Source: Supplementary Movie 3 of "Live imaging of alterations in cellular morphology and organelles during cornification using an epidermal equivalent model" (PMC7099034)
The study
The authors grow a living, multilayered epidermis from normal human epidermal keratinocytes and film it in 3D with a two-photon microscope, to follow what happens to cell shape and organelles when granular cells of the uppermost living layer turn into corneocytes (cornification).

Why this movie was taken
It is part of the basic description of untreated models, and follows the nucleus of one granular cell. The single greyscale panel shows Hoechst 33258, which labels DNA. The matching figure uses maximum projections of 10 optical sections (6 µm in z), with brightness adjusted to make low signals visible, so bright areas may be saturated; the movie is probably processed the same way. The printed clock runs from 0 to 93 min over 32 frames, 3 min apart. The scale bar is unlabelled, probably 5 µm as in the figure.

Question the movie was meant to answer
What happens to the nucleus and to the distribution of its DNA signal during cornification, and when?

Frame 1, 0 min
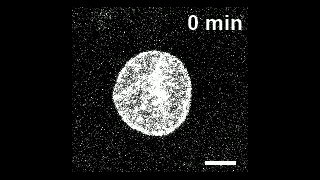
This nucleus belongs to a granular keratinocyte, a cell in the last living layer of the epidermis, which is about to turn into a corneocyte: a flat, dead envelope packed with keratin and cross-linked protein. To make that change, the cell must dismantle its own organelles, including the nucleus. In other work, epidermal DNA removal depends on nucleases such as DNase1L2 and DNase2, and the nuclear lamina is taken apart as well, but fixed tissue rarely catches the intermediate steps. Hoechst marks DNA, so the movie can show whether chromatin condenses, leaks out or is digested, and in what order; it does not report the envelope or nuclease activity directly.

At 0 min the nucleus still looks intact. Its DNA is confined within a smooth, rounded outline roughly 13 µm across (if the bar is 5 µm), and the surrounding cytoplasm holds only scattered background noise. Chromatin forms a dense rim, as expected where heterochromatin is tethered to the lamina, and a dense central mass, possibly heterochromatin gathered around a nucleolus. The weaker regions between them are probably more open chromatin or nucleolar space. Saturation hides how compact the brightest DNA is. I see no shrinkage, fragmentation or DNA escape yet.

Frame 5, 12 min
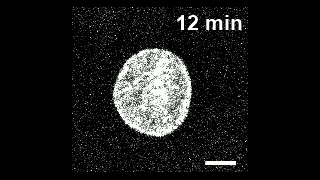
The nucleus keeps its DNA fully contained through the first 12 minutes, so its dismantling has not visibly begun. The outline stays smooth and almost the same size, with at most a slight lengthening along one axis that is too small to call a shape change. No Hoechst signal above background appears in the cytoplasm, which argues against a large breach that would let chromatin out, although small leaks of proteins through the envelope would go unseen here.

Inside, the dense rim and central mass both persist. The central mass looks a little more broken into clumps than at the start, but this is a gradual, patchy difference in a noisy, probably saturated projection. Slow chromatin movement or a slight tilt of the nucleus could produce it, so I would not read it as condensation. Any nuclease acting now has not removed enough DNA to dim the nucleus noticeably, though saturation could mask a modest loss.

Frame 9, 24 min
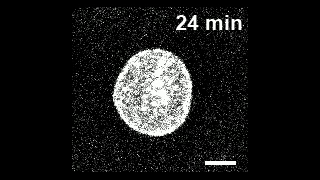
The nucleus is still holding its DNA in place at 24 min, with no visible sign of dismantling. Its outline keeps the same size and smooth curve, and the cytoplasm remains at background, so neither shrinkage nor chromatin escape has started.

The central chromatin clumps stay in nearly the same positions relative to one another and to the rim, so the genome's large-scale arrangement is stable, with no sign of mixing or collapse. The rim has grown slightly brighter, by about 8% since the start, while the chromatin inside it has not changed and the clumps are no sharper. A little more chromatin may be packing against the lamina, but the rise is small and a slight change in the depth of the nucleus would do the same, so I would not call it condensation yet. If the cell has already begun cornifying, its early steps are leaving DNA packing largely untouched at this resolution; Hoechst alone cannot tell whether they have begun.

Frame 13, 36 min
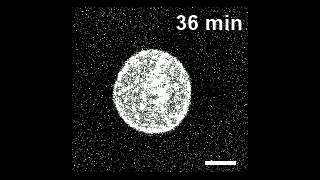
The nucleus still keeps its DNA enclosed at 36 min, but it may be starting to get slightly smaller. Its long axis shortens by roughly 3–4% while its width hardly changes, leaving a somewhat rounder outline. The shortening builds up mostly after 30 min and lasts, so it is not a single-frame flicker. However, a side view of the same nucleus in a companion movie shows it shifting by about 1 µm in depth around 33 min, and such a shift or a small tilt could also produce it. If real, it might reflect water loss or altered tension from the cytoskeleton on the nucleus; Hoechst cannot separate these.

The chromatin does not collapse with it. The central clumps stay in place, and the rim keeps the slight gain in brightness it had at 24 min without growing further, so there is no progressive compaction yet. The cytoplasm remains at background, so there is no visible DNA escape, and the nucleus has not dimmed in a way that would suggest substantial digestion.

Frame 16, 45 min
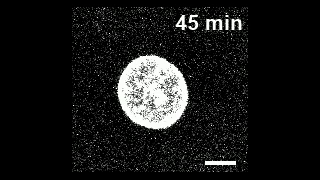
The nucleus has now begun to draw in and concentrate its chromatin, the first clear nuclear change of this cornification. It holds its size until about 39 min, then contracts faster with each time point, from roughly 12.3 by 13.4 µm to 11 by 12 µm, losing about a fifth of its projected area. A side view of the same nucleus in a companion movie shows that it grows taller, by about a third, over the same minutes, and the cell layer around it thickens too. The nucleus is therefore mainly rounding up, with little net loss of volume so far. A swelling cell, or a cytoskeleton that squeezes or releases the flat nucleus, could do this; neither is reported here. In cultured rat keratinocytes, rapid nuclear shrinkage depends on actin and myosin II (PMC8184862).

The DNA stays inside. The dense peripheral rim thickens first along one side, then all round, while the central mass keeps its place, so chromatin is probably packing against the lamina; increased dye entry or binding could add to the brightening. Saturation cannot explain the smaller outline, though it may exaggerate the rim's thickness. The cytoplasm stays at background, so this change precedes any visible DNA escape or substantial loss.

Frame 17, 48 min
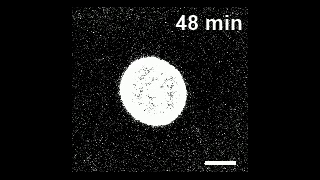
The nucleus keeps drawing in from all sides, losing about another tenth of its projected area in 3 minutes to reach roughly 10.5 by 11.3 µm. It is not yet losing much volume: in the companion side view the same nucleus is now at its tallest, about half again its early height, which roughly offsets the smaller outline. The flat nucleus of a granular cell has become a nearly full, rounded body inside a thickened cell.

Its chromatin has gathered at the edge. In a thinner optical section from the companion movie, Hoechst forms a sharp, bright shell just inside the nuclear outline plus the central mass, with a dim zone between them little brighter than before. The filling-in seen here, where only a few dim patches remain, therefore comes largely from looking through the shell's bright top and bottom, and saturation makes it more abrupt. The genome is condensing onto the lamina rather than breaking into separate masses. Hoechst in the side view has also about doubled since 36 min, more than the narrowing alone would give, so the DNA is probably binding more dye.

The nuclear edge is now slightly rougher, with a thin, faint fringe. This could be the first DNA escaping, but blur from a brighter nucleus would look the same. The wider cytoplasm remains near background, so I would not call it leakage yet.

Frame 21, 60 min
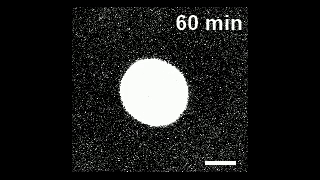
The nucleus has now collapsed into a thin disc, although its outline here hardly changes and stays about 11 µm across. The companion side view shows its height falling from the 48 min peak to about 40% of it, mostly between 51 and 57 min. Most of its volume loss therefore happens here; outline and height together suggest that about half the original volume has gone, probably as water and soluble protein leave. In the companion section the bright shell and dim zone give way to an even, fine speckle by 54–57 min, so the chromatin shell seems to have been pressed into one layer. Here the last dim patches fade in the same minutes and the interior saturates. Hoechst in the side view also keeps rising until about 57 min, so more dye is probably reaching or binding the DNA.

Outside the nucleus, weak signal rises mainly between 51 and 57 min and then levels off, with no halo or breach at the nuclear edge. In the companion movie it rises within this cell's layer but not in the deeper layers, so light from other depths is unlikely. Dye entering through a leaky plasma membrane, DNA fragments or autofluorescence could explain it. In isolated mouse granular cells, the cell membrane does become permeable to a normally excluded DNA dye during this death (PMC9102150).

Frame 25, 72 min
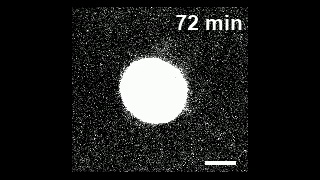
The flattened nucleus now appears to begin losing a little DNA into the surrounding cytoplasm. Its outline holds at about 11 by 10.5 µm, and up to 66 min its edge changes little. From 69 min a weak Hoechst fringe thickens around it, and by 72 min a faint patch reaches roughly 3–4 µm out from one flank, with shorter fringes elsewhere along the edge.

This uneven, nucleus-centred signal supports leakage better than the diffuse rise seen by 60 min, which has hardly grown further. Blur from the nucleus should make a more even halo, and in the companion movie, where most of the nucleus is not saturated, total Hoechst no longer rises after about 57 min, so brighter glare does not explain the growth. The envelope and lamina have probably become permeable in places, and nucleases may be cutting chromatin into pieces small enough to escape, but neither is labelled here. Material at another depth remains possible for the patch. The order is rounding and chromatin condensation, flattening, a pause of about 12 minutes from 57 min, then probable escape.

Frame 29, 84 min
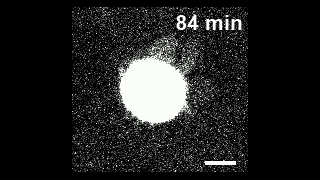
The nucleus is now very probably losing DNA into the cytoplasm, at several places along its edge. The patch first seen at 72 min strengthens steadily and becomes a distinct lobe, continuous with the nuclear edge and reaching about 4 µm out. A second lobe develops beside it from about 75 min, separated by a darker gap, and reaches about 5 µm by 84 min. A third, fainter patch appears on a neighbouring flank from about 78–81 min and spans about 4 µm, and smaller tufts persist elsewhere. One side of the nucleus stays almost free of it. Growth in place over successive time points makes unrelated out-of-focus material less likely.

Small DNA fragments in open cytoplasm should spread several micrometres within seconds to minutes, yet these lobes stay local and patchy. The escaping DNA is therefore probably large, still tethered to chromatin, or held back by dense keratin or membrane; local openings in a weakened lamina would explain the separate sites. The compact body is roughly unchanged, at about 10.7 µm across, so most DNA apparently remains inside.

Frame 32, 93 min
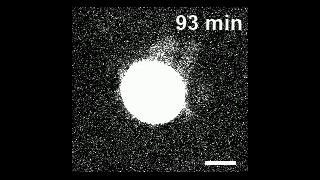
The nucleus continues its slow, local leak of Hoechst-labelled material, probably DNA, while most of its DNA stays in the compact body. The first two lobes strengthen slightly but barely extend, staying about 4 and 5 µm long, and the third, fainter patch persists on the neighbouring flank. Signal between the bases of the first two fills in somewhat, so neighbouring openings may be merging or feeding one patch. None spreads far, which still favours large, tethered or trapped DNA. Dye or autofluorescence in organelles beside the nucleus could also look patchy.

The compact body holds at about 10.6 µm, with no breakup. Saturation here could hide digestion, but the less saturated companion side view of this nucleus shows no clear fall in total Hoechst from 57 to 93 min, so large-scale DNA loss has probably not begun. The movie therefore ends before the nucleus is cleared. Its sequence is a stable nucleus until about 36–39 min, rounding up with chromatin condensing at the edge until 48 min, flattening and volume loss until about 57 min, then probable leakage from about 69–72 min. Compaction thus precedes visible escape, perhaps packing chromatin before nucleases finish removing it.

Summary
A granular keratinocyte becomes a corneocyte by dismantling its own contents, including its nucleus. For about 36 min this nucleus keeps its size, dense chromatin rim and central mass, apart from a slight late shortening. Between 39 and 48 min its outline contracts quickly, from about 12.3 by 13.4 µm to 10.5 by 11.3 µm (if the bar is 5 µm), losing nearly a third of its projected area. A companion movie of the same nucleus in side view shows that it grows taller meanwhile, so it is mostly rounding up, while chromatin condenses into a shell at its edge. Between 51 and 57 min it collapses into a thin disc and probably loses about half its original volume; the interior saturates and weak diffuse signal rises outside in the same minutes. From 69–72 min a fringe and then patchy lobes grow beside the nucleus, probably DNA passing through a weakened envelope. At 93 min a compact, bright nucleus remains, so clearance is unfinished.

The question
The movie answers partly. It clearly shows that the nuclear outline shrinks and its DNA signal becomes more concentrated, starting at about 36–39 min, with the outline settled by 48–51 min (compare 24 and 48 min). The flattening at 51–57 min is invisible in this view and comes from the companion movie. It supports, less firmly, a later spread of DNA signal into the cytoplasm: a patch appears at 72 min and three local lobes are present by 93 min. This spread is weak, and dye or autofluorescence could contribute. The movie does not show when DNA is digested or cleared: the companion view gives no clear loss by 93 min, and in another movie of the study condensed nuclei dim only over hours. This movie follows one nucleus, so the timing may vary between cells.

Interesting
1. The nucleus rounds up before it flattens. The side view shows its height rising about half above the early value by 48 min, then falling to about 40% of that peak by 57 min. The cell layer around it thickens too, so cell swelling followed by sudden water loss may drive both steps. The shape change is near certain; the cause is a guess. Test with 3D volume measurements alongside calcium, pH and cell-volume reporters, and with myosin inhibition, since nuclear shrinkage in rat keratinocytes needs actin and myosin II (PMC8184862).

2. Hoechst rises more than narrowing alone would give, and diffuse signal appears in the cell just as the nucleus flattens. The plasma membrane may be admitting more dye, or chromatin binding more. Confidence is moderate. Test with unsaturated imaging of tagged histone, a membrane-impermeant dye and dye-free controls.

3. The lobes stay within about 5–6 µm of the nucleus for over 15 min. DNA may leave through local openings and be tethered or trapped by keratin. I am fairly confident they persist, less so that they are DNA. In another movie of the study, a different condensed nucleus becomes surrounded by scattered Hoechst dots about two hours later, so the form of escape may vary. Test with labelled lamin, histone and keratin, and with DNase1L2 or DNase2 knockdown.

